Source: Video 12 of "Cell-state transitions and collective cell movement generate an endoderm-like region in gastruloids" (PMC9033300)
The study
The authors grow 3D aggregates of mouse embryonic stem cells (gastruloids) in Activin and FGF, with a pulse of the Wnt agonist Chiron from 48 to 72 h after plating, and follow cell states, cell movements and aggregate shape as a model of germ layer formation.

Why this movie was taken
To follow T-Brachyury (T-Bra) and the whole tissue together after the pulse. The line is T-Bra-GFP/NE-mKate2; the caption does not restate the treatment, presumably the standard pulse. Live two-photon imaging near the midplane. Left: sulforhodamine B (SRB) added to the medium, purple to yellow, bright in medium and extracellular space, so cells look dark and outlined; dead cells and small vesicle-like spots can also be very bright. Middle: T-Bra-GFP, blue (low) to green-yellow (high). Right: merge, SRB red, T-Bra green. The clock runs from 78 to 93 h; the methods give 2 to 4 min between frames. Scale bar 100 µm. Tilted image borders come from registration.

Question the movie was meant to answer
How do T-Bra signal, cell positions and aggregate shape behave over this period, and does anything change?

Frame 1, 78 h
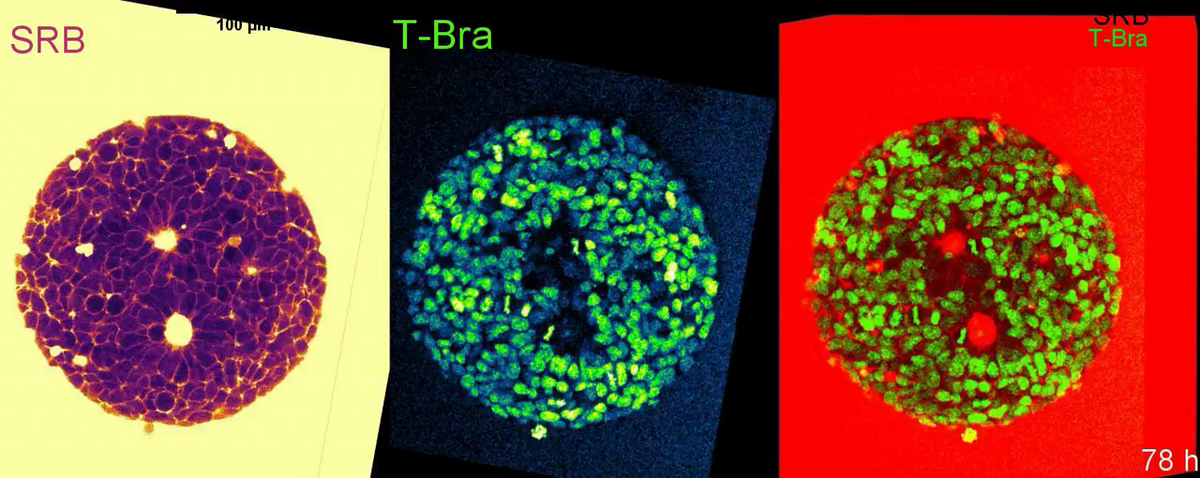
This gastruloid is a ball of mouse embryonic stem cells about six hours past its presumed Chiron pulse. In the embryo, Wnt and Activin/Nodal signalling switch on T-Bra in the primitive streak, where epiblast cells loosen their epithelial contacts and become mesendoderm. The movie asks whether an aggregate with no outside source of asymmetry can sort such cells to one side and then elongate.

At this point it has done neither. The outline is nearly circular, and T-Bra-GFP nuclei lie all around the section, strong ones mixed with weak ones, with no clear pole. The mixture suggests that neighbours given the same treatment respond to different degrees or at different times.

The main pattern is from inside to outside. Around two SRB-filled cavities, elongated cells converge like the spokes of a rosette, and T-Bra is low or absent in much of this region. These cells probably keep an epithelial, epiblast-like organisation with apical sides facing the lumen, though no polarity marker is shown. Toward the surface, cells are rounder and SRB-filled gaps wider, as expected of looser adhesion. Small bright GFP bars near the cavities are probably metaphase plates, so cells are still dividing, while some very bright SRB bodies near the edge are probably dead cells.

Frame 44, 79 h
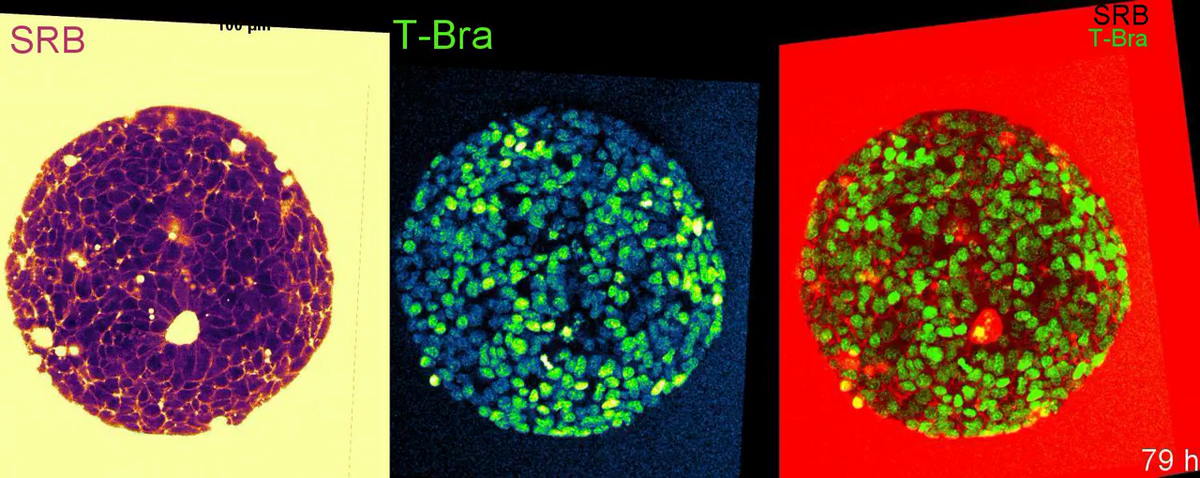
The gastruloid is remodelling its interior before it has picked an axis. The upper cavity shrinks stepwise from a clear round lumen to a faint spot, and the spokes around it lose definition, while the lower cavity stays open and becomes less round. The rosette cells around the upper cavity are probably losing their shared apical surface, although a slow shift in focal depth could also carry a small lumen out of the section.

Weak-to-moderate T-Bra nuclei now occupy much of the formerly dark core, so the inside-to-outside contrast noted earlier is fading. Cells there may be switching on T-Bra, or positive cells may be mixing in; these frames cannot separate the two. GFP-bright material in the lower lumen is probably a shed, dying cell.

The aggregate widens slightly, consistent with continued growth, but remains round. Strong nuclei cluster along one flank, yet others are scattered throughout, so there is still no convincing T-Bra pole.

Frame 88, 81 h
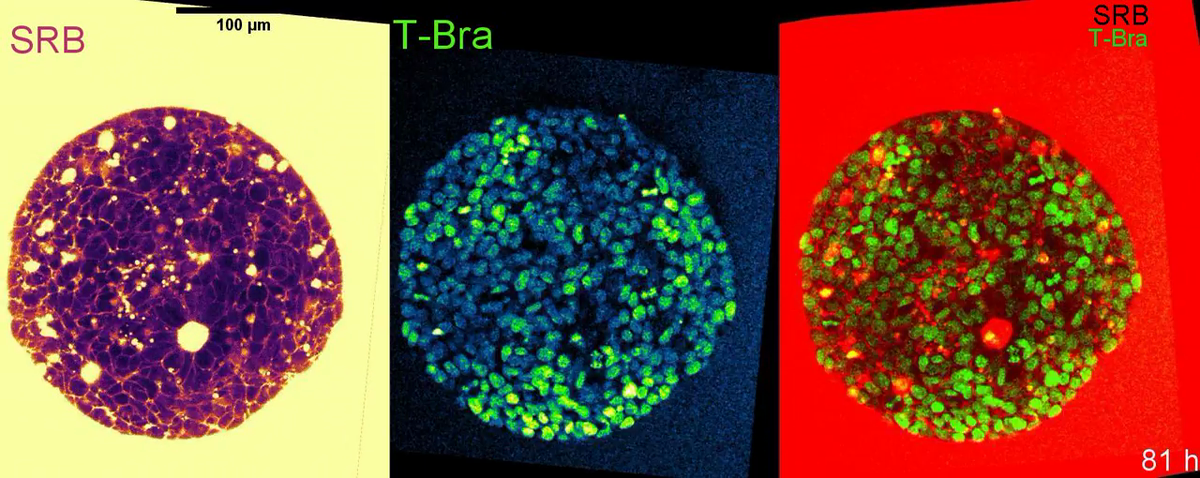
The gastruloid is beginning to lose its uniform T-Bra distribution, while its outline stays round and only slightly wider. Nuclei through the core and much of the upper half are now dimmer, whereas strong nuclei crowd the lower rim and part of one flank. The lower enrichment comes and goes before strengthening late in the interval, and another strong cluster persists near the opposite, upper rim, so this is a tentative bias, not yet a pole. The fading of the inside-to-outside contrast noted earlier has therefore not continued.

Cell rearrangement, falling reporter expression or both could produce this. Bleaching or focal drift may add to the dimming, though uniform bleaching would not spare one rim.

The lower lumen flattens, then rounds up again, so its rosette persists. The upper cavity does not reopen; SRB-bright vesicles accumulate around its former site, and larger bright bodies multiply near the surface. These are probably cell debris, or dye taken up by cells. Metaphase-like bars show that T-Bra-positive cells are still dividing.

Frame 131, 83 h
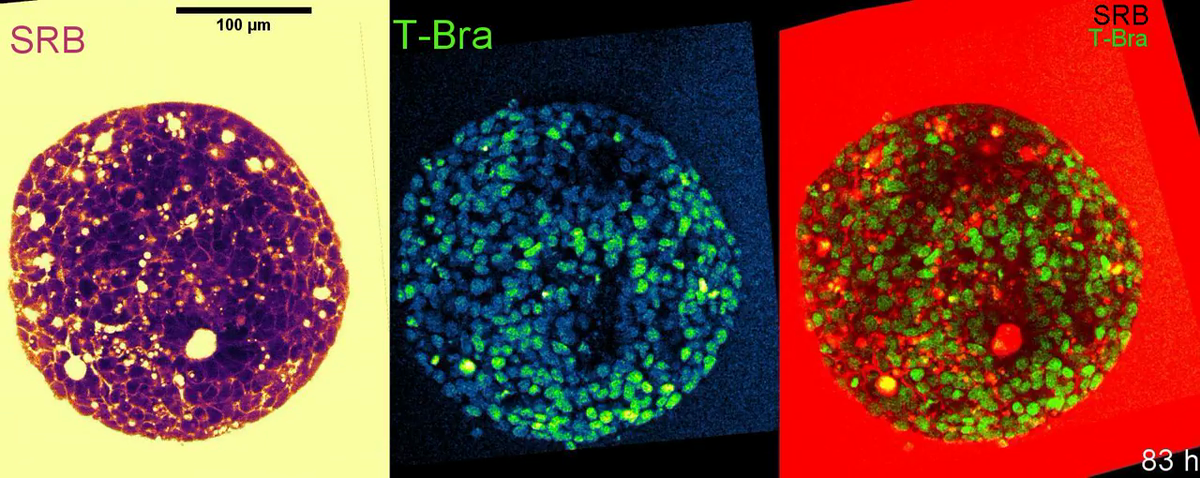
The gastruloid is sorting locally into T-Bra-rich and T-Bra-poor neighbourhoods while the bias of the last interval holds. The lower rim dims, but the opposite, upper region dims proportionally more as its rim cluster largely fades, so the contrast between the two ends is kept without yet making a clean pole. Along one flank, a group of strong nuclei shifts closer to the surface before dimming and dispersing.

Cells are also starting to move in bulk. The outer layer of both flanks creeps toward the upper, T-Bra-poorer end at about 5 µm/h, while the core with the lower lumen drifts slowly the other way. The movement is weak and fluctuates, so it is only a beginning.

A T-Bra-poor patch lies beneath the top of the aggregate, where SRB shows tightly packed cells with little fluid between them. A second surrounds the lower lumen, which changes shape but stays open. Both fit cells keeping closer, epithelial-like contacts while T-Bra-positive cells occupy looser tissue, though no adhesion marker is shown.

SRB-bright vesicles accumulate on the side away from the bright flank, and one large body there becomes GFP-bright, probably dying T-Bra-positive material or autofluorescent debris. The outline remains round, so elongation has not begun.

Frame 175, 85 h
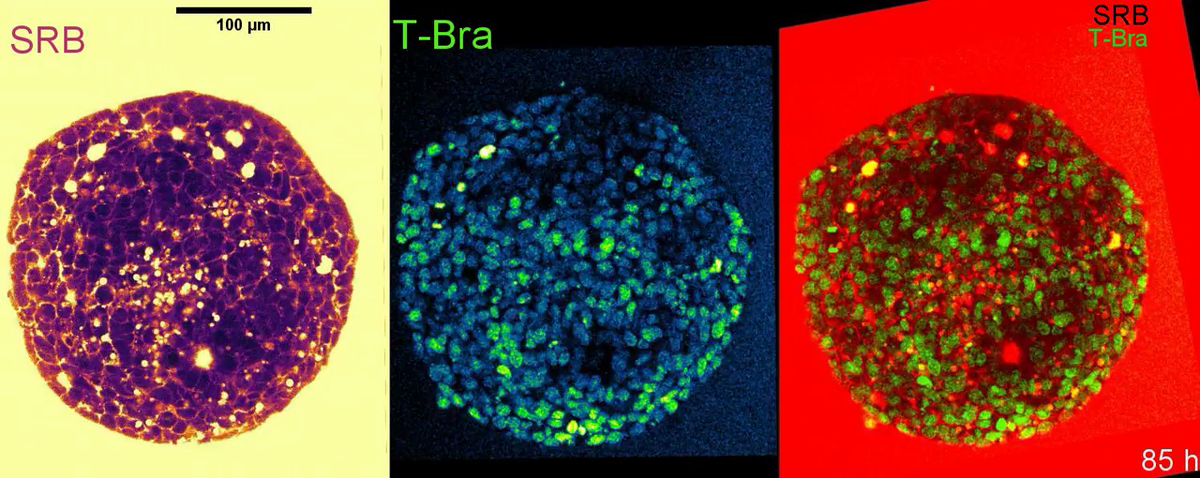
The gastruloid is consolidating its T-Bra-poor territory beneath the top, while its tissue begins to circulate. The outer layer of the T-Bra-positive flank moves toward the cap at about 9 µm/h, and the core moves slowly the opposite way, carrying the lower lumen and its T-Bra-poor surround toward the lower rim. Flank and core thus slide past each other at roughly 12 µm/h, a collective movement rather than random mixing.

The patch broadens into a cap as strong nuclei on the adjoining flank dim. T-Bra falls in that flank tissue even as it moves, and in cap tissue that hardly moves, so falling reporter expression probably acts alongside movement, although cells leaving the section could add to it. Strong T-Bra persists in the core and, with fluctuations, along the lower rim, which makes uniform bleaching an insufficient explanation.

Cells in the cap stay tightly packed under a smooth surface, which begins to bulge. By the end, a flattened, slightly concave shoulder separates the cap from the moving flank. Differences in adhesion or surface tension could produce both the shoulder and the flow, but the section stays nearly round, so this is not yet elongation.

The lower lumen shrinks. Small SRB-bright vesicles gather in the core, probably debris carried or engulfed by neighbouring cells, while several large, probably dead bodies remain within the cap.

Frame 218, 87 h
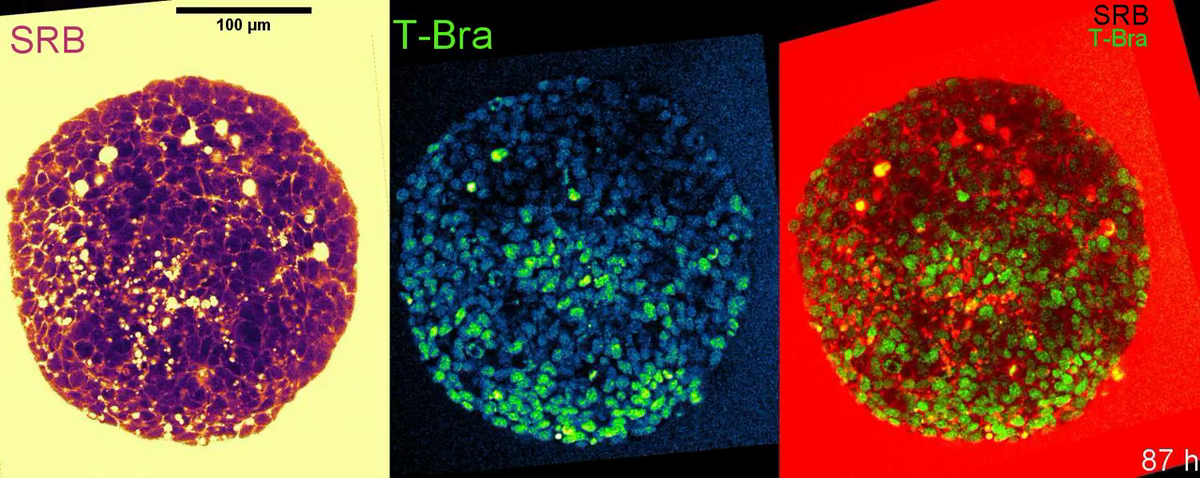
The gastruloid is now separating into a T-Bra-poor half and a T-Bra-rich half, as the bias of earlier intervals deepens sharply. A broad crescent of strong nuclei builds along the lower rim and persists, while strong nuclei disappear from the upper flanks, leaving mostly weak ones there. A second strong group in the core peaks midway, then thins slightly, so sorting is incomplete.

A counter-flow accompanies the change. The core streams toward the T-Bra-rich pole while the outer layer of at least one flank runs toward the cap, the two sliding past each other at about 15 µm/h. The core, still fairly rich in T-Bra, is therefore brought toward the rim where the crescent grows. The cap loses signal with little net movement, and the flank tissue loses it on the way up, so movement and falling reporter expression probably both build the polarity.

The shoulder noted earlier flattens and the outline rounds up again, so it was a transient deformation. T-Bra polarity is therefore emerging before lasting shape change.

The lower lumen, carried poleward, shrinks to a faint spot and is lost, so its rosette has probably closed, unless it left the section. SRB-bright vesicles gather toward one lower flank, while large dead bodies stay in the cap, where the cells look rounder and more clearly outlined by the end.

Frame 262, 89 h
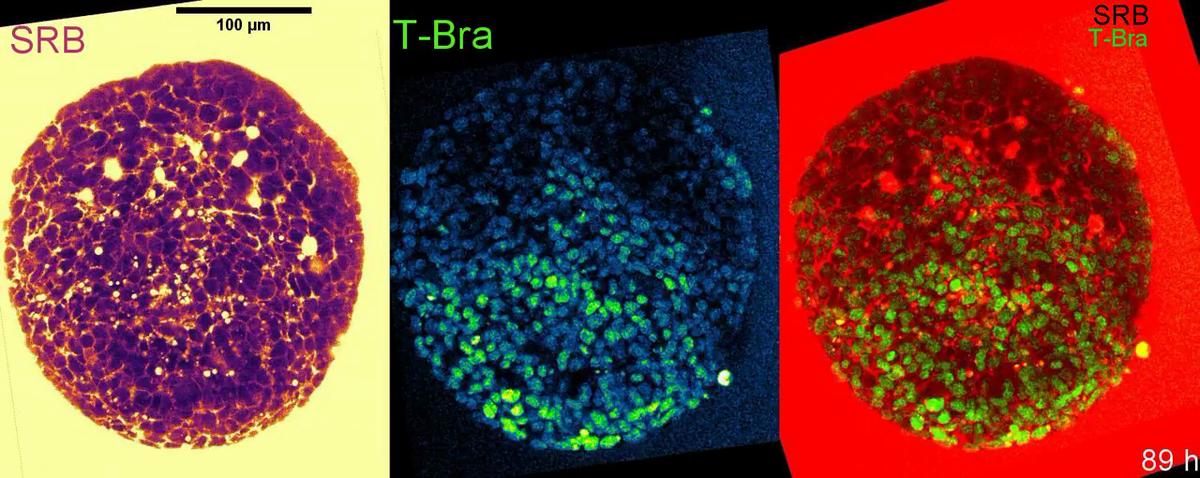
The gastruloid is keeping its T-Bra polarity and turning it into a more visible boundary. The T-Bra-poor cap deepens across the upper flank, while strong nuclei stay in the core and lower rim despite some flicker. Along the interface, SRB-filled gaps widen around large, rounded T-Bra-poor cells, and some neighbouring T-Bra-positive nuclei look flattened parallel to it. Weaker adhesion between unlike cells could produce this, so the cap is no longer uniformly compact; its outermost cells remain closely packed.

The counter-flow steadies into a two-sided circulation: the core moves toward the T-Bra-rich pole while the outer layers of both flanks move toward the cap. The thin layer of weakly T-Bra-positive cells over the cap's flank lies in this upward stream and climbs with it, so it probably consists of flank cells that dim as they arrive. A T-Bra-poor patch remains near the former lower lumen, which does not reopen, so sorting is incomplete.

The cap bulges again beside a flattened shoulder, and the aggregate lengthens by about 5% along its T-Bra axis against about 2% in width. This may be early elongation, but the previous bulge regressed. GFP-bright bodies lie just outside the surface, probably shed dying cells, while small SRB-bright vesicles thin out inside, perhaps through clearance or drift from the section.

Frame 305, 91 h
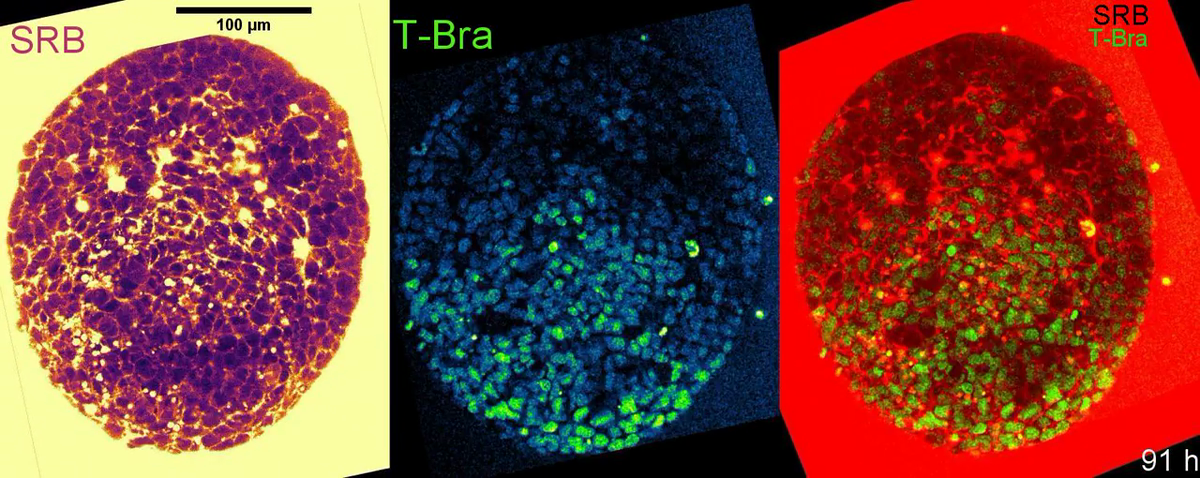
The gastruloid is now elongating along its T-Bra axis. Its length grows steadily, by roughly 8%, while its width hardly changes, so swelling or uniform growth alone is a poor explanation. The earlier bulge regressed, but this one builds without reversing. From about 90 h the tip of the cap meets the edge of the imaged field, so the 8% is if anything too small.

Most of the added length lies in the T-Bra-poor cap, whose outer cells stay tightly packed. The circulation continues at about 15 µm/h between core and faster flank: flank cells stream into the cap while the core moves toward the T-Bra-rich pole. Delivery of cells to the cap can therefore help lengthen it, although division or rearrangement there may add to this.

T-Bra polarity sharpens too: strong nuclei thin out in the core but remain in a crescent along the lower rim, probably through poleward movement together with falling expression. Below the cap, SRB-filled spaces broaden and partly join around the large bright bodies, consistent with weak cohesion and debris collecting at the interface. A C-shaped, GFP- and SRB-bright body on one flank is probably a dying cell. Small vesicles are abundant again, especially in the lower flank opposite, so their earlier thinning was not lasting clearance.

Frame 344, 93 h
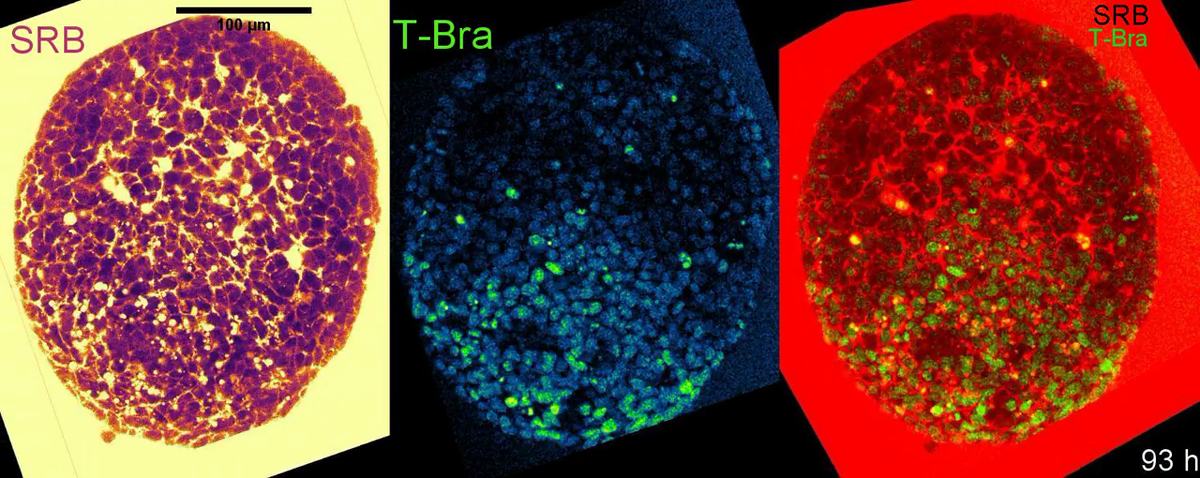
The gastruloid keeps its elongated shape, T-Bra polarity and circulation, with the core still moving toward the T-Bra-rich pole and the outer flanks toward the cap. It lengthens by at least 3 to 4%, but both ends now run into the edge of the imaged field, so whether elongation is slowing cannot be judged.

The main change is in the T-Bra-poor half, where SRB-filled spaces spread from the interface into a network around rounded, separately outlined cells. The cap's interior was tightly packed in earlier notes, so T-Bra-poor no longer means compact here; these cells have probably weakened their contacts or taken up fluid between them, perhaps as they change fate. SRB spaces and vesicles also increase in the T-Bra-rich half, so some of the loosening is general.

Strong T-Bra nuclei still favour the lower rim, after a brief bright cluster on one lower flank, but fewer remain by the end, and most of the lower half is weak to moderate. Falling reporter expression, drift in depth or bleaching could explain this; the cropped rim hides only a thin strip. A T-Bra-poor group near that rim shows that sorting is still incomplete.

Paired GFP bars in the T-Bra-poor flank are probably mitotic chromosomes, so division may contribute to growth there. The C-shaped body dims and becomes lobed, as a dying cell would. Overall, T-Bra polarity has preceded lasting elongation.

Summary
The gastruloid breaks its own symmetry, although medium surrounds it on all sides. After the presumed Wnt pulse, T-Bra marks cells taking a primitive-streak-like, mesendodermal path. At 78 h these cells lie all around a nearly circular section, strong and weak intermixed, and T-Bra is low around two rosette-like cavities. The upper cavity closes by about 79 h; the lower drifts toward the future T-Bra-rich pole and is lost at about 86 to 87 h.

A T-Bra bias toward one rim appears at 81 h and deepens, with local flicker, as a T-Bra-poor cap forms opposite. From about 82 to 83 h the tissue begins to circulate, clearly so from about 84 h: the core flows toward the T-Bra-rich pole and the outer flanks flow toward the cap, sliding past each other at about 15 µm/h. By 87 h T-Bra-poor and T-Bra-rich halves persist, and by 89 h a boundary separates them, though sorting stays incomplete. An early bulge at 85 h regresses. Lasting elongation along the T-Bra axis starts at about 87 to 89 h, is fastest at 89 to 91 h, and leaves the section at least 1.2 times longer than wide at 93 h, when both ends are cut by the field edge. Meanwhile the cap's interior loosens into rounded cells with fluid between them. Dividing and probably dying cells appear throughout.

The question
The movie answers most of it. T-Bra is widespread at 78 h, biased toward one rim at 81 h, patchy with a T-Bra-poor cap at 85 h and polarised at 87 to 89 h. The outline is still nearly round at 86 h but distinctly longer at 93 h, so T-Bra polarity precedes lasting elongation.

Cell positions change by collective flow. Small early movements become a steady two-sided circulation that overlaps the growth of polarity and continues through elongation. T-Bra also falls in cap tissue that hardly moves and in flank tissue as it is carried upward, while the pole stays bright until about 91 h. Movement and falling reporter signal therefore probably both contribute. Bleaching or depth drift may explain some overall dimming, but not the regional contrast by themselves. Exchange of cells across the section, and what drives the flow, remain unresolved, and one aggregate in one plane cannot show how general this is.

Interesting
1. Core and flanks move in opposite directions along the T-Bra axis. A difference in surface tension between the two ends could pull the outer layer toward the cap and return tissue through the core. An E-cadherin-GFP aggregate from the same study shows a similar circulation, with E-cadherin-positive tissue carried toward one pole. Confidence in the flow is high, in its cause low. Laser ablation at the surface and local actomyosin inhibition would test it.

2. The T-Bra-poor cap goes from tightly packed (85 h) to a network of SRB-filled spaces around rounded cells (93 h). These cells may be changing adhesion and fate, perhaps after earlier T-Bra expression. The loosening is clear; its cause is uncertain. E- and N-cadherin and fate-marker staining, with T-Bra lineage tracing, would test it.

3. By 93 h small SRB-bright vesicles concentrate in the T-Bra-rich half, while larger bodies and pools lie mainly in or beside the T-Bra-poor half. The core flow may carry small debris poleward while large bodies sit in the slow-moving cap; engulfment by T-Bra-rich cells or different death rates could also contribute. Confidence in the pattern is moderate, in the explanation low. Tracking in full volume, a caspase reporter, and membrane and lysosome labels would help.

